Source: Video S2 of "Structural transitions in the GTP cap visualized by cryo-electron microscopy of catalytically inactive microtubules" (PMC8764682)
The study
The authors use cryo-electron microscopy and TIRF fluorescence microscopy on microtubules assembled from purified recombinant human tubulin, in which the catalytic glutamate of alpha-tubulin needed for GTP hydrolysis is replaced (E254A or E254N), to investigate the structure of the GTP-bound lattice and how end-binding (EB) proteins bind it.

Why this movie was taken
It is a close-up from the TIRF assays of growing E254N microtubules. There are no cells. Two microtubules, one on the left and one on the right, grow from surface-attached, GMPCPP-stabilised porcine brain microtubule seeds labelled with CF640R (magenta). The E254N tubulin (12.5 µM, with GTP) carries no fluorophore, so the newly grown parts are seen only through bound mGFP-EB3 (green, 40 nM). Single panel, 30 °C. The printed clock (min:sec) runs from 00:00 to 20:00 over 61 frames, about 20 s apart; imaging began 2 to 3 min after the chamber was sealed. Scale bar 5 µm.

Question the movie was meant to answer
How do E254N microtubules grow over time, and how is mGFP-EB3 distributed along each one and between the two?

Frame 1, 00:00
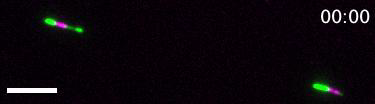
Microtubules lengthen by adding GTP-bound αβ-tubulin at both ends, usually faster at the plus end. In normal microtubules, α-tubulin's glutamate 254 then catalyses hydrolysis of the GTP on the β-tubulin below it, so only a short cap near the tip stays in a GTP or GDP-Pi state. EB proteins bind between protofilaments, at the corner where four dimers meet, and sense that state, which is why they normally form tip comets. E254N removes the catalytic side chain, so the lattice should stay cap-like and stable, and EB3 should bind along its whole length. The experiment tests whether it does so uniformly.

Both seeds have already nucleated growth in the minutes before imaging. The left seed carries an extension at each end: a short one, about 1 µm, densely coated with mGFP-EB3, and a longer one, about 1.5 µm, coated weakly except at a brighter tip. The right seed has a strongly coated extension of about 1.7 µm and only a trace of EB3 at its other end. The GMPCPP seeds themselves bind little EB3. Extensions of the same tubulin therefore already differ in EB3 density, possibly reflecting protofilament number, lattice conformation or end polarity; one frame cannot say which, nor identify the plus ends.

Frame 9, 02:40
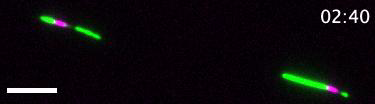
All four ends of the two microtubules add tubulin and none shortens, as expected if blocked hydrolysis leaves the E254N lattice stable. The right microtubule's densely coated extension lengthens from about 1.7 to 5 µm (roughly 1.2 µm/min), and the left's weakly coated side advances at about 0.7 µm/min; their opposite ends gain only 0.2 to 0.3 µm/min. The fast ends are therefore probably plus ends, and polarity alone cannot explain EB3 density, since on the left microtubule the densely coated end by the seed is the slow one.

The brighter tip noted earlier was not a comet: its seed-side boundary stays put while strongly coated lattice is added beyond it. The stretch of nearly 1 µm next to the seed loses most of its faint EB3. The right microtubule's slow end shows a similar gap of about 0.4 µm, which EB3 briefly bridged near 02:00 before leaving again. EB3 thus reads a local lattice property, sharply bounded on the left, perhaps protofilament number or twist set near the seed.

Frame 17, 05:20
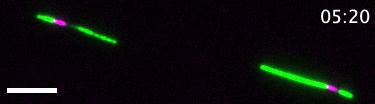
The E254N lattice keeps growing from both ends of both seeds without a catastrophe, consistent with hydrolysis being blocked. The right microtubule's fast end adds about 2.3 µm (0.9 µm/min), giving an extension a little over 7 µm, and the left's adds about 1.7 µm (0.6 µm/min). The slow ends gain only 0.3 to 0.6 µm.

On the right microtubule's slow side, mGFP-EB3 now loads lattice that had stayed dark. Since about 04:00 the dense stretch has extended back toward the seed as well as outward, and the gap is almost closed. Lattice already built can therefore switch from weak to strong binding, which a change in protofilament number would not readily explain; a spreading change of lattice conformation probably would. The left's gap stays dark, and the lattice beyond it thins slightly and becomes beaded in its outer part. Gain at one site and thinning at another cannot both come from a falling supply of free EB3. The right's long extension stays coated to its tip, though saturated signal could hide change there.

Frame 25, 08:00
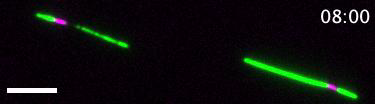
Strong EB3 binding has spread back over the right microtubule's slow-side gap until, by about 05:40 to 06:00, the dense coat abuts the seed. This completes the in-place switch and favours a cooperative lattice change. EB binding is reported to convert E254N lattice to a twist that favours more binding (PMC12186500), so EB3 may have driven it. That end gains another 0.4 µm by about 07:20, then halts.

Both fast ends lengthen but are slowing: the right adds about 1.8 µm (0.7 µm/min), reaching about 9 µm, and the left about 1.3 µm (0.5 µm/min). Falling free tubulin is a possible shared cause, because a lattice that cannot depolymerise returns no dimers.

The left's fast side switches the other way. Its stretch beyond the dark gap dims, recovers around 07:40, then loses about a third of its EB3 within 20 seconds, while the outer stretch keeps its coat, brightest in the last micrometre. The left's short extension does not dim, so bleaching cannot explain the drop; flexing out of the evanescent field might. Because a stretch is lost rather than a moving tip gained, this is not clearly a comet.

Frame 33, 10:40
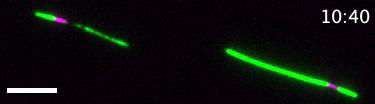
The left microtubule's fast end has stopped growing and does not collapse. Its EB3-marked tip holds position from 08:00 through the interval while the extension flexes. In ordinary microtubules, an end that stops adding GTP-tubulin usually loses its cap and shrinks within seconds to tens of seconds, so surviving more than two minutes fits blocked hydrolysis. Growth beyond the tip that binds no EB3 would be invisible.

The right microtubule's fast end meanwhile adds about 2 µm at a steady 0.75 µm/min, giving an extension near 11 µm coated to the tip; both slow ends barely move. Falling free tubulin alone therefore cannot explain the stall. The left end may have a local fault, such as tapered protofilaments or a lattice mismatch.

EB3 loss on the left's stalled side has spread outward: the outer stretch, still strongly coated at 08:00, falls to the sparse, beaded level of the inner part over about two minutes. The last micrometre also weakens but fluctuates and is relatively bright again at 10:40, so its enrichment does not require ongoing growth. The left's short extension stays densely coated, which argues that its partner's loss is a local lattice change rather than a fall in free EB3.

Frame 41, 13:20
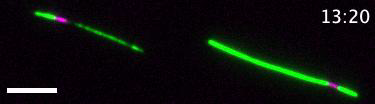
The left microtubule's fast end has resumed growth, so its stall was a reversible pause. The EB3-marked tip was already creeping forward soon after 10:40 and advances about 1.5 µm at a fairly even 0.6 µm/min. Whatever blocked this end was therefore probably repairable, such as uneven or tapered protofilaments that filled in, rather than the permanent lattice mismatch suggested earlier. Alternatively, the end kept growing with too little EB3 to be seen, although the marked tip moved on from where it had stopped without a jump.

The right microtubule's fast end adds about 2 µm at 0.75 µm/min, making its densely coated extension close to 13 µm long. That rate no longer declines, which weakens the earlier suggestion of tubulin depletion. Both slow ends barely change.

The left lattice that formed the brighter tip at 10:40 is now weakly labelled, and a bright spot lies in newer lattice just behind the present tip. This is compatible with newer lattice binding EB3 better, but the spots fluctuate too much to establish a comet. The dark gap beside the left seed persists.

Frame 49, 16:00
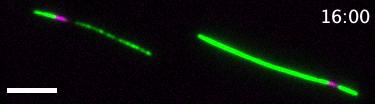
Both E254N microtubules keep lengthening without catastrophe, but both fast ends slow. The right one adds about 1.2 µm (0.45 µm/min, down from 0.75), making its extension roughly 14 µm, and it advances most slowly in the last minute. The left adds about 1.1 µm (0.4 µm/min), with its EB3-marked tip nearly still between 13:40 and 15:00 before moving on. Such brief, reversible pauses fit local tip faults that get repaired. The slow ends barely change.

The earlier claim that the right end's rate no longer declines held only temporarily, so falling free tubulin is again possible. A drop by almost half after a steady stretch, however, could equally reflect changing tip structure. The right tip also looks slightly narrower at the end, perhaps from tapered protofilaments or less bound EB3.

On the left's fast side, the bright spot behind the 13:20 tip has given way to several spots across the outer half. mGFP-EB3 is therefore probably exchanging on a weak-binding lattice rather than tracking a cap. The dark gap beside the left seed persists.

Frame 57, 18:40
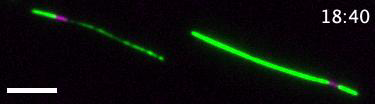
The two E254N microtubules still grow without catastrophe, but their fast ends have swapped rank. The left one speeds up from 0.4 to about 0.5 µm/min, adding roughly 1.3 µm to make an extension a little over 10 µm long. The right one slows again to about 0.26 µm/min, adding 0.7 µm, and it creeps during the first minute before advancing faster. Both slow ends barely change.

Falling free tubulin might still lower both rates over the long term, but it cannot explain this opposite shift, because the two ends share one solution. Each tip's own structure probably sets its short-term rate. Dense EB3 does not ensure the faster growth either, since the sparsely labelled end now leads.

mGFP-EB3 still coats the right extension to its tip. On the left it thins over the inner half and forms changing spots farther out. The isolated spot at the left tip is no comet: at 18:20 labelling was nearly continuous there, which fits exchange on weak-binding lattice.

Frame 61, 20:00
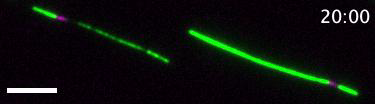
Both E254N microtubules end the 20 minutes still growing at their fast ends, with no catastrophe at any end. The left fast end adds about 0.6 µm at about 0.5 µm/min, making its extension nearly 11 µm, while the right adds about 0.3 µm, barely moving until 19:00, to reach about 15 µm. Their rates remain uncoupled, again pointing to local tip structure. The slow ends scarcely change.

mGFP-EB3 now marks the left's last 2.3 µm more strongly than the lattice behind. The rear edge stays close to the bright spot present at 18:40 while the tip advances; a comet's would probably have followed. That edge lies close to where the tip paused before 15:00, so lattice built after the pause may differ, in twist for example, from that built before. Some lattice already present at 18:40 also gains EB3, so growth alone does not explain the enrichment; earlier bright stretches faded, so a lasting switch remains a guess. The right extension stays coated and the left's dark gap persists: unhydrolysed GTP lattice, as expected here, does not guarantee uniform EB3 binding, and other work likewise finds E254N lattice divided into segments of differing EB affinity (PMC11893814).

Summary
Αβ-Tubulin dimers bring GTP into a growing microtubule. E254N removes the side chain that triggers its hydrolysis, so the new lattice should stay cap-like and stable. mGFP-EB3 binds between protofilaments and reports local lattice structure. Over 20 minutes no end showed a catastrophe, and no EB3-marked extension shortened. The right microtubule's fast end, probably its plus end, grew from about 1.7 to 15 µm, slowing from roughly 1.2 to 0.3 µm/min. The left's grew from about 1.5 to nearly 11 µm, stalled from 08:00 to 10:40, resumed, and outpaced the right after 16:00. Falling free tubulin may slow both in the long term, but this exchange of rank points to the state of each tip. The slow ends gained about 1.3 µm (left) and 1.8 µm (right), mostly before 08:00. EB3 coated the right's long extension densely to the end, although all dense stretches dimmed somewhat late on. On the right's slow side a dark gap filled in between about 04:00 and 06:00, whereas the left's long extension, strongly coated at first, thinned into changing spots. The left's short extension stayed well coated.

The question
The movie answers partly. E254N microtubules grow persistently, mainly from one end, with reversible pauses (00:00 to 20:00; stall at 10:40). EB3 binds along most of the lattice rather than as a moving comet, but not uniformly: 10:40 and 20:00 show a dense right extension, a sparse, spotted left one and a dark gap beside the left seed. Binding also changes on lattice already built, upward at 05:20 on the right and downward at 08:00 to 10:40 on the left. The movie does not show the cause, confirm the nucleotide state, or say how common each pattern is, since only two microtubules appear. Dense signal is saturated, and lattice without EB3 is invisible.

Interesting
1. A dark gap first adjoined each seed on one side only: the left's fast side and the right's slow side. The right gap, about 0.4 µm, filled in until the coat met the seed by 06:00; the left gap never did. I am confident of this. Protofilament number should not change in place, so a cooperative change of conformation, perhaps helped by EB3, is my guess; EBs are reported to convert E254N lattice twist (PMC12186500). Varying EB3 concentration, or cryo-electron tomography across seed junctions, would test it.

2. EB3 on the left's long extension is unstable: the stretch beyond the gap lost about a third of its signal within 20 seconds at 08:00, the outer part followed by 10:40, and the outer 2.3 µm is strong at 20:00. The left's short extension did not dim at 08:00, so bleaching or EB3 depletion cannot explain that drop, though both could contribute to the later general dimming. Movement out of the evanescent field is possible. Single-molecule EB3 dwell times would test for a lattice switch.

3. The left tip stalled and restarted without collapsing. Repair of an uneven tip is plausible, but unseen EB3-free growth is possible. Interference reflection microscopy, which needs no label, would decide.

